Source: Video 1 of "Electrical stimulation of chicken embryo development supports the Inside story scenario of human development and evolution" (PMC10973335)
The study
The author films living chicken embryos at early stages, applies brief electrical pulses to the head in some of them, and uses numerical modelling to ask how the mechanics and texture of embryonic tissue shape the head and brain.

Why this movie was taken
It is the reference recording of normal development, without electrical stimulation. A whole chicken embryo is imaged in vivo at low magnification (0.7X) on day 2 of incubation. It is a single greyscale panel; no stain or fluorescent marker is mentioned, so brightness should not be read as a specific molecule. The head end is to the right. The recording lasts 15 h over 188 frames, roughly 5 min per frame if evenly spaced (the interval is not stated, and some frames may be repeats). Scale bar 1 mm. Labels in the last frame mark the chorio-amniotic fold and the nasal territory. No clock is printed. A black strip at the left edge of the last frame is outside the image.

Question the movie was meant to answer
How do the shape, orientation and position of the head and the rest of the embryo change, if at all, over these hours of normal development?

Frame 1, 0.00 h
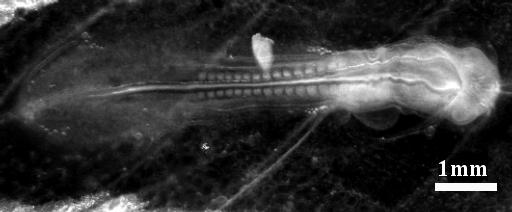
This is a living chick embryo lying flat on the yolk, built as a layered sheet that is turning into a tubular body. Along its midline the neural tube swells into brain vesicles at the head. Beside the tube, paraxial mesoderm segments into somites from head to tail, while the tail end keeps adding tissue. In normal chick development, the brain then bends, the head turns onto its left side, and the chorio-amniotic fold sweeps tailward over the body. These movements depend on growth, contractility and the stiffness of connected tissues. This unstimulated recording provides the baseline for asking how head shape and orientation change without electrical pulses.

About 14 somite pairs can be counted, consistent with stage HH11-12. The trunk axis is nearly straight, but the head has probably begun to turn: the eye on the heart side already stands out as a round, rimmed swelling, and an otic pit shows only on the opposite side. A curved margin crosses the brain just behind the broad forebrain, and the midline stops there. It is probably the free edge of the anterior amniotic fold, known to cover the forebrain at HH12 (PMC3960272). The heart bulges from one flank behind the head, which fits rightward looping seen from the dorsal side. Behind the last somites the midline fades into a flat caudal region, probably still elongating from streak and tail-bud progenitors. With no marker, brightness mainly reflects tissue thickness and light scattering.

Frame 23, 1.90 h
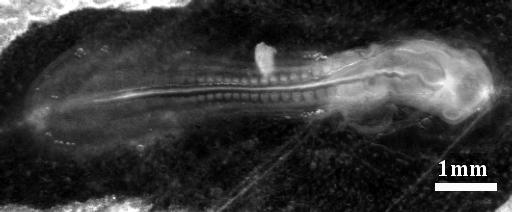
The head is beginning to bend and probably to twist, while the trunk behind it stays almost straight. The neural tube arches at hindbrain level, by a little over 0.1 mm relative to the line of the trunk, and the front of the head swings a few degrees toward the heart-bearing flank, the embryo's right if this is a dorsal view. The optic swelling on the far side flattens but keeps a notch behind it, while the one on the heart side still stands out. A small dark spot appears beside the hindbrain on the heart side, probably the second otic pit rolling into view, so both pits can now be seen. This fits the known turn onto the left side, which brings the right eye upward.

The curved margin behind the forebrain moves tailward by about 0.2 mm relative to the trunk, as an advancing anterior amniotic fold would. The driving force for bending cannot be read from these frames; uneven brain growth, the looping heart and tension in attached membranes are all candidates. The caudal margin drew inward mostly within the first 0.6 h, as folds in the surrounding membrane shifted, so the sheet may simply be relaxing. One new furrow sharpens behind the last somite, so about one pair has been added.

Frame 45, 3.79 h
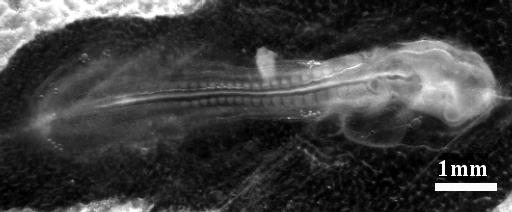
The amniotic fold is probably sliding back over the midbrain while the head turns further onto its side. The margin that first lay behind the forebrain moves tailward by about 0.3 mm, and the visible hindbrain midline ends at its rounded edge. That shortening is therefore better read as covering by a fold than as the midbrain flexing away. Known fold growth reaches midbrain and anterior hindbrain at about HH13 (PMC3960272).

Rotation shows in the otic organs. The ring beside the hindbrain on the heart side comes into view by about 2.5 h and sharpens into a probable otic vesicle, while the one at the opposite edge fades. The eye on the heart side keeps the round outline it had from the start. Head flexure adds only about one degree and the neck arch does not rise, so turning dominates this interval.

The heart outline changes little until 3.2 h, then spreads smoothly outward as a thin-walled, darkening sac, perhaps filling or exposed by rotation; part of the outline may be pericardial wall. It shows none of the frame-to-frame scatter expected of a vigorously beating heart caught at random phases, so its beat is probably absent or too weak to resolve. Behind the trunk somites another furrow forms, adding about one pair. The caudal margin draws in only about 0.05 mm as oblique ridges sharpen.

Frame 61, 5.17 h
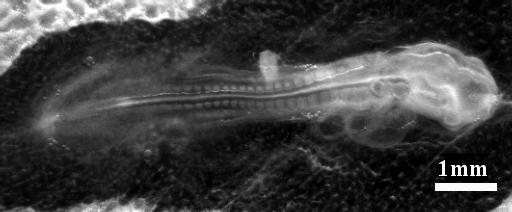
The heart is now seen to beat, while the amniotic hood probably keeps covering the head. Until about 4.7 h the heart outline enlarges smoothly from frame to frame as a distended, dark sac. From then on its outline and interior differ in almost every frame, and it is smaller and rounder by 5.17 h. A heart beating between frames would give this scatter; none was visible earlier, so contractions have probably started, resumed or become strong enough to move the wall. Recovery from handling is one possible reason, but nothing here reports it.

The rounded margin over the hindbrain retreats steadily toward the otic vesicle by about 0.2 mm, whereas the eye and otic vesicle draw together by well under 0.1 mm. Bending alone therefore explains little of that retreat, and the fold's advance explains it better.

Inside the head, elongated contours gradually emerge between hindbrain and eye, perhaps brain walls or pharyngeal tissue seen through the thinner amnion behind the margin or more from the side. Head flexure adds about two degrees, and the neck arch has not risen since 1.9 h. One more somite furrow appears, while the tail margin is essentially unchanged.

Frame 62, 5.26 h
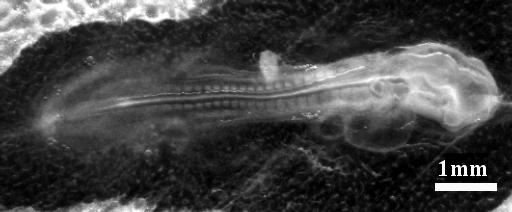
The heart is the only part that visibly changes, and it has most likely been caught at a different point in its beat. The outer wall of its bulge reaches about 0.07 mm farther from the body than at 5.17 h, while its width along the axis hardly changes. Inside, the oblique paler band and the dark pocket beneath it have given way to a broader, more even dark space, as would fit a looped ventricle filling with blood. The smaller ring just tailward, perhaps an inflow vessel or part of the heart's inflow end, keeps its size.

In chick embryos of this age the heart beats more than once per second, so frames minutes apart sample it at random phases. This rebound supports the earlier suspicion that the shrinkage by 5.17 h was not regression. Movement of the pericardial wall remains possible.

The head, otic vesicle, straight trunk and tail margin show no clear change, so bending, torsion and any fold advance are too slow to resolve over about five minutes.

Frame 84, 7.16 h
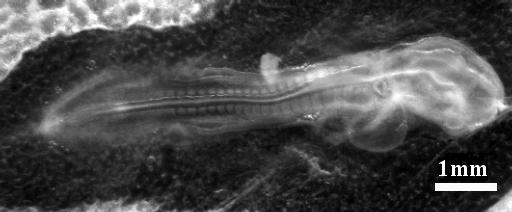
The head is enlarging, and the cervical trunk behind it is starting to curve. The head profile deepens by about 0.15 mm, as growing, fluid-filled brain vesicles would produce, although a lifting amniotic hood could add to the outline. Otic level rises nearly 0.1 mm above the line of the trunk after staying flat since 1.9 h, and head flexure adds about four degrees, so both have quickened.

The probable amniotic fold closes the clear window over the hindbrain by about 6.5 h and its margin reaches the front of the otic vesicle. A brain contour now continues forward beneath the covered region, so the old rounded end was a covering edge. From about 6.2 h a bright oblique band runs from this margin across the base of the heart and persists whatever the beat phase. It joins the margin directly, so it is more likely the side limb of the same fold than outflow tract or pharyngeal tissue.

The midline gains a gentle step in the anterior somite region, perhaps where the turning head pulls on the flatter trunk. Lateral folds sharpen beside the trunk and tail, possibly early body or amniotic folds. About one more somite pair separates, and the tail tip moves away from the mid-trunk by only about 0.05 mm.

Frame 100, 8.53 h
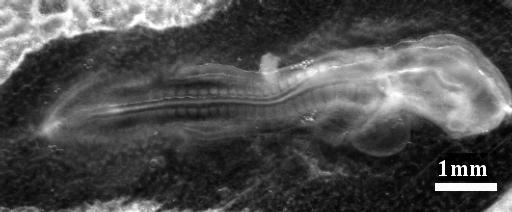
The forward brain is expanding, probably as its wall grows and fluid fills the lumen. The front brain wall advances steadily by about 0.15 mm while the eye hardly moves, and the dark space behind it, probably a vesicle lumen, widens and darkens. The tip of the head now reaches the recording edge, so the share of a lifting amniotic hood in its outline cannot be measured there. The unmoved eye also suggests little new flexure or torsion at the forebrain.

The otic vesicle is sharp until about 7.6 h, then shrinks from view and is nearly lost by 8.53 h. The chorio-amniotic fold probably covers it, since the bright margin followed from the forebrain now lies across it. That margin has slowed, gaining only about 0.1 mm on the otic vesicle in this interval.

Farther back, the anterior somite region bends more steeply and the lateral fold beside the mid-trunk bows outward, so the bend is slowly deepening. The heart outline shrinks near 8.1 h and rebounds, consistent with beat phase. One further somite furrow appears behind the others, and the tail margin extends by about 0.05 mm.

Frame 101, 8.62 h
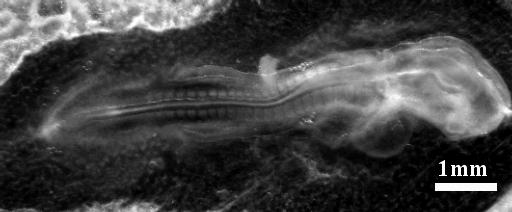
The embryo shows no resolvable step of development over these five minutes. Everything in view moves together by about 0.04 mm: head, trunk, tail margin, membranes and surrounding yolk all shift by the same amount in the same direction, so this is a displacement of the recording and not a movement of the head. Once it is allowed for, the forward-brain wall, its dark probable lumen, the eye and the hindbrain contour keep their spacing, and neither flexure nor torsion has advanced measurably.

The heart is the exception. The haze across its bulge has resolved into darker spaces beside a paler band, and its wall does not follow the common shift, which fits a different beat phase, as before. The otic vesicle stays hidden and the bend in the anterior somite region holds its shape, so neither was a passing effect of a single frame.

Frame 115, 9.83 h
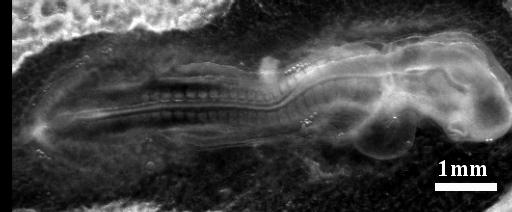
The embryo is now visibly lengthening at its tail end while the bend behind the head deepens. Relative to the mid-trunk, the tail margin moves away gradually by about 0.12 mm, so elongation is no longer slight. The brighter midline tissue extends tailward too, consistent with tail-bud progenitors supplying the axis and the neural tube taking shape behind them. Another somite furrow is just becoming visible, the sixth since 0 h, giving about 20 countable pairs. That is one pair every 1.6-1.7 h, close to the 90 min known for chick embryos with 15-20 somites (PMC11025740).

The neural tube arches over 0.1 mm farther over the anterior somites, which fan along the curve, as expected if cervical flexure or torsion is spreading tailward. In the head, the probable brain lumen keeps widening and darkening, and the upper front brain wall closes on the outer outline, so the brain is growing within its covering and not merely being lifted with it. The eye outline sharpens without moving much.

The fold margin still lies at otic level and gains only about 0.1 mm. The heart keeps alternating between larger, darker and smaller, paler outlines, as beat phase would give.

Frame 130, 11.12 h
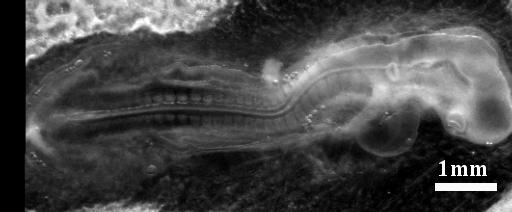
The head is rolling farther onto its side while the neck bend deepens. The eye shifts gradually inward from the head's edge by roughly 0.15 mm and opens into concentric outlines, probably optic cup and lens, as expected if the right side is turning toward the viewer. The forebrain tip meanwhile projects beyond it, and the notch between face and heart sharpens, so forebrain growth and cranial flexure probably contribute.

The otic vesicle re-emerges steadily as a closed ring while the bright margin moves from its level to the tailward side, gaining about 0.2 mm on it. The thick edge of the amniotic fold has thus probably passed over the vesicle, leaving thin, transparent amnion behind, though torsion may also help expose it.

Behind it, the neural tube arches 0.2 mm or more farther while the mid-trunk stays straight, the fastest rise so far, concentrating curvature over the fanned anterior somites. The tail margin extends by about 0.05 mm before coming close to the recording edge, consistent with continued axial elongation. The heart alternates between smaller and larger outlines without net enlargement, so beat phase explains most of its change.

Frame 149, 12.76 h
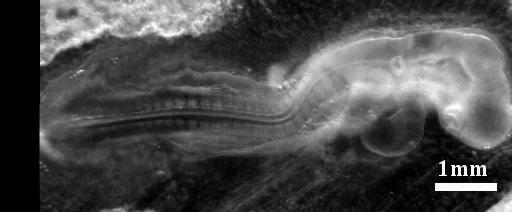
The neck is bending more sharply while the chorio-amniotic fold probably spreads tailward over it. Relative to the mid-trunk, the neural tube arches another 0.2 mm over the anterior somites, and the dorsal contour rounds into one continuous curve from neck to midbrain, as expected for cervical flexure. The eye and otic vesicle draw together by only about 0.06 mm, but the head axis rotates about four degrees against the trunk and the forebrain projects farther past the eye, so head flexure continues too.

The bright, curved margin that crossed the otic vesicle now advances steadily by about 0.4 mm, faster than in the preceding hours, veiling the foremost somites and blurring the neural tube beneath. Its unbroken course from forebrain to neck, and the otic vesicle still sharp behind it, favour the amniotic fold over pharyngeal tissue rolling into view.

The heart looks smaller at 11.4-11.6 h and then fuller, still compatible with beat phase. The mid-trunk stays straight. The tail end now meets the recording edge, so its elongation can no longer be judged.

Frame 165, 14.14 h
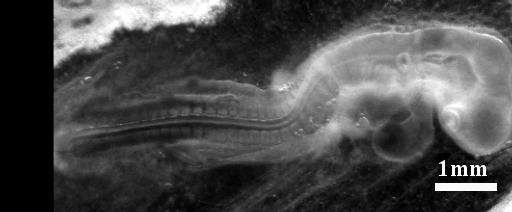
The head is swinging further ventrally as a unit, and the neck takes up most of the bend. The line from otic vesicle to eye has rotated by about six degrees relative to the trunk, yet their spacing hardly changes. Flexure within this part of the head has therefore slowed, while cervical flexure continues. The dorsal arch rises gradually, by roughly 0.15 mm above the mid-trunk, and the neural tube climbs more steeply past the fanned somites.

The heart ends closer to the face, as expected when the neck folds ventrally. Its bulge alternates between small and large, again fitting beat phase, but a separate dark space becomes clearer toward the tail from about 13.5 h. This may be the atrium or inflow end, exposed by looping or torsion.

The bright margin over the anterior somites moves tailward by another 0.2 mm or so, while the otic vesicle stays sharp, consistent with continued amniotic-fold advance. The mid-trunk remains straight; the tail end is cut off, so its growth cannot be judged.

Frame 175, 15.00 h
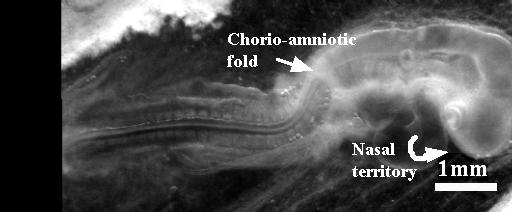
The chorio-amniotic fold keeps sliding tailward over the neck while the neck goes on arching. The author's label falls at the bright margin followed here from behind the forebrain at 0 h, so that margin is the fold's leading edge. It moves by about 0.15 mm farther over the fanned anterior somites. Somite blocks behind it show more clearly, as expected if a thick leading edge leaves thin amnion in its wake.

The otic vesicle rises about 0.1 mm farther above the mid-trunk, about the same rate as in the previous interval, so cervical flexure has not stopped. The eye and otic vesicle keep their spacing and the head axis turns only one or two degrees more, so bending remains mainly cervical. The heart alternates between small and large, fitting beat phase, but even its small outlines now lie closer to the face, suggesting a real approach as the neck folds. The labelled nasal territory lies on the ventral face near the eye; no pit is resolved.

Over 15 h, the unstimulated head has flexed, rolled and enlarged while the mid-trunk stayed nearly straight. These images alone cannot identify the driving force.

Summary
The embryo is a tube forming from a flat sheet, with brain, somites, heart and membranes mechanically joined, so growth or tension in one can move the others. At 0 h the trunk was nearly straight, with about 14 countable somite pairs; the head had probably begun to turn and the amniotic fold already capped the forebrain. By 3.8 h rolling brought the right-hand otic vesicle into view as the left one faded. The fold margin, labelled at the end, can be followed throughout: over the midbrain by 3.8 h, across the otic vesicle at about 8.5 h, and over the anterior somites from about 12 h. The heart swelled smoothly until 4.7 h and visibly beat only from then on. Between 5.3 and 8.5 h the brain enlarged and a bend appeared over the anterior somites; it was still growing at 15 h. About six somite pairs formed by 9.8 h, roughly one every 1.6-1.7 h, and the tail end lengthened before leaving view.

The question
The movie answers this partly: clearly for shape and orientation, less so for position. The head changes from a near-dorsal view in line with the trunk (0 h) to a side view (11.12 h) with the forebrain pointing ventrally, roughly across the trunk axis (15 h). The line from otic vesicle to eye turns by about 25 degrees against the trunk, and otic level rises about 1.3 mm above the trunk line. The forebrain enlarges, the neck arches dorsally and the face approaches the heart, while the mid-trunk stays nearly straight. Frames at 5.17, 8.53 and 11.12 h show the intermediate steps. Whole-embryo displacement is uncertain because the recording itself shifts, abruptly at 5.17 and 8.62 h and steadily afterwards as the black strip grows. One embryo seen in two dimensions cannot separate flexure fully from torsion, measure variability or identify forces.

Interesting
First, the neck bend precedes the fold margin's arrival there: it is present by 8.53 h, when the margin is still at otic level. The fold already covered the head, however, so tension transmitted through it remains possible. The otic vesicle fades as the margin crosses it and reappears behind it, as a thick leading edge trailing thin amnion would give. I am fairly sure of the order and unsure of the cause. Cutting the fold before 7 h and measuring curvature would test it.

Second, the heart showed no visible beat until 4.7 h, and the neck, whose arch had not risen since 1.9 h, began arching within the next two hours. Blood pressure might help expand and bend the brain, or both may reflect recovery from handling; somites formed throughout, so development had not stopped. Confidence in a causal link is low. Slowing or stopping the heart reversibly, with curvature measured, would test it.

Third, the forebrain wall advanced between 7.2 and 8.5 h as its probable lumen widened, while the eye barely moved. Lumen pressure may expand the brain unevenly. I have modest confidence, because rotation alters outlines. Draining the lumen during three-dimensional imaging, with sham controls, would test it.

